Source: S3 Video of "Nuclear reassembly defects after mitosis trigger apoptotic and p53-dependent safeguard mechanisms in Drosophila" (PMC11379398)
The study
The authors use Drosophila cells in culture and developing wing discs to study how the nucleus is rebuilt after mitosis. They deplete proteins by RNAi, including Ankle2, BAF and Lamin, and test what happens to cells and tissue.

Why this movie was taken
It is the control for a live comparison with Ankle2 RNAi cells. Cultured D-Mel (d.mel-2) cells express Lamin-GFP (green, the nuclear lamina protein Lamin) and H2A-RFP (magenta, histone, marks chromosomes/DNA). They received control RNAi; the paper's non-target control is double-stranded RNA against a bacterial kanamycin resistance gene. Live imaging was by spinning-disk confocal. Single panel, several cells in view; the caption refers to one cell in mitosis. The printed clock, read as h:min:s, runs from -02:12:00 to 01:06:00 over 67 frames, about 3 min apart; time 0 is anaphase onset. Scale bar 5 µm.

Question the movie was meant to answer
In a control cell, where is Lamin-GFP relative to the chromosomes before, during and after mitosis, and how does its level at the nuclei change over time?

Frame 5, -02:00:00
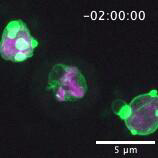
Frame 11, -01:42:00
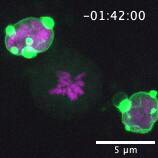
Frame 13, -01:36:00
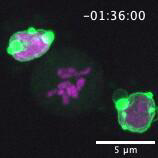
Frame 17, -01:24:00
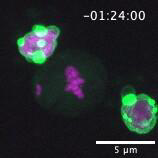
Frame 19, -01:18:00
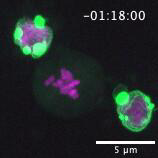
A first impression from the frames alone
A control cell spends about two hours in mitosis, with repeated loss and recovery of alignment. Seen: H2A condenses and the lamina collapses from about -02:06 to -01:57, but sisters separate only at 00:00. A compact band at -01:24 splays at -01:18, re-forms, throws out a chromosome at -00:42, tidies at -00:36, then becomes waisted and tilted before the final compact plate. Established: unattached kinetochores sustain the checkpoint. Inference: repeated attachment failure, cohesion fatigue or a supernumerary chromosome, with light stress or Lamin-GFP load as possible causes. If the Ankle2 RNAi cell spends a different time in mitosis, prolonged mitotic phosphorylation could confound the reassembly comparison.

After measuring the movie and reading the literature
Slow chromosome alignment in one long control mitosis
In the one control cell filmed here, about two hours passed between nuclear breakdown and chromosome separation: some chromosomes, including one stranded near a spindle pole, lined up late, the line-up then held for over an hour with small disturbances, and the cell divided evenly.

First, what could not be tested: no kinetochore or microtubule marker, no light-dose series and no set of control cells exists in these files, so the cause of the delay is open. Everything below rests on one control cell.

That cell is slow. As its lamina breaks, Lamin-GFP floods the cytoplasm; the signal is about half-way up at -02:00 and flat by -01:54. Sisters part at 00:00. About 120 minutes separate breakdown from anaphase. No frames are repeated, and Fig 2E prints this cell at -129 min before breakdown and again at anaphase.

The claim of repeated loss of alignment needs narrowing. Histone spread along the later division axis climbs to 13.3 px at -90 min, when chromosomes reach toward both future poles, then falls to 3.7 px at -69. From -90 to -81 min one chromosome lies detached at the left pole, so the band at -01:24 is incomplete. That band does loosen at -81, before the straggler arrives (464 to 548 px), which supports part of the first reading. Afterwards the plate stays at 3.6-5.3 px. It widens slightly between -69 and -57 min, throws out one chromosome at -42 that returns within 3 min, and shows a mild waist and tilt. A complete plate is never lost.

Anaphase is even, 317 against 314 px. With scatter coming before the plate rather than after it, cohesion fatigue is unlikely. A late polar chromosome is a known route to delayed alignment and can account for about the first 50 minutes. The remaining 69 are unexplained: a hidden attachment fault, slow checkpoint silencing, as known in PP1-depleted S2 cells, or stress from light or reporter would all fit.

The length is not repeated in 0 of 3 other movies: about 70 min in the Ankle2 cell with the same markers, and about 37 and 41 min in the GFP-BAF control and Ankle2 movies, timed by a different marker. A control in S2B Fig still has its lamina at -60 min. These speak against calling two hours typical. Control cells do show about 36% lagging chromosomes (S2C Fig), so attachment trouble is common, though this cell has no clear laggard.

The proposed confound is weak in this pair: the control spent longer in mitosis than the Ankle2 cell yet recovered lamina. I have no durations for the plotted cells. The paper prints the times but I found no analysis of them, and my searches gave no numeric baseline. This is probably cell-to-cell variation of a known kind, and of low interest.

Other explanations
1) Light, Lamin-GFP load or culture stress contributes: about 0.35, overlapping the best reading. For: neighbours carry very bright Lamin-GFP blobs and this is the longest of 4 filmed cells. Against: S4, same markers and 3-min interval, took about 70 min; this cell divides and rebuilds nuclei. Laser dose not found in the text; Lamin-GFP level not compared between cells. Untested.
2) Cohesion fatigue: about 0.05. It needs sister separation and scattering after prolonged metaphase (PMC3149067). Here the scatter precedes the plate, the last 30 min tighten (SD 5.1 to 3.6) and the split is even. Against my rejection: SD does rise 3.7 to 4.6 between -69 and -57 and one chromosome strays at -42.
3) Supernumerary chromosome or transient extra spindle pole: about 0.15. Fits the early spread; no tubulin and no countable karyotype. Untested.
4) Slow checkpoint silencing with all chromosomes attached: about 0.15. Known in PP1-87B-depleted S2 cells (PMC5433843). Untested.
5) Clock or splice artefact: about 0.02. No repeated frames; Fig 2E prints the control at -129, -3 and 0 min.
6) Mitotic length explains the Ankle2 lamina defect: about 0.05. In this 1 pair the control is longer (120 vs 70 min) yet recovers lamina. I have no durations for the 12 and 22 cells in the paper's plot.

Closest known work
Nearest: PMC11379398 (source, opened): same cell in Fig 2E with times; duration and alignment not discussed in the passages read. Left as new: only the description of one cell's late polar chromosome and about 69-min plate wait.
PMC9101661 (opened in passages): review of late-aligning polar chromosomes, mainly human cells; same kind of event.
PMC5433843 (opened in passages): checkpoint-dependent metaphase delay in S2 cells after PP1-87B depletion despite stable attachments; here no depletion and no Mad1 marker. Control time is in its figure; I did not obtain it.
PMC7438335 (opened in passages): times NEBD to anaphase in S2 controls and CENP-C-depleted cells; numbers only in its figure.
PMC2525683 (opened in passages): S2 controls congress normally, mostly amphitelic.
PMC3149067 (opened in passages): cohesion fatigue in human cells; scattering follows the plate.
PMC10353892, PMC11835388 (opened in passages; related Ankle2/BAF and PP2A work) and PMC6003134 (opened in passages, a check, S2 lamina dispersal): no control timing found.

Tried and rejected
Cohesion fatigue (scatter precedes the plate, even anaphase). Loss of a complete plate (SD stays 3.6-5.3 px after -69). My own first reading that the -01:18 splay was only the straggler arriving: rejected, because the main mass also loosens at frame 18. Duplicate frames: none below threshold. The first segmentation was useless in frames 4-6 because lamin signal masked the nucleus; breakdown was timed from cytoplasmic GFP. Specks as chromosome 4: not resolvable. S4 frame-18 spike: other nucleus. Searches on Drosophila-cell mitosis timing and attachment gave no numeric S2/D-Mel baseline in the text I read.

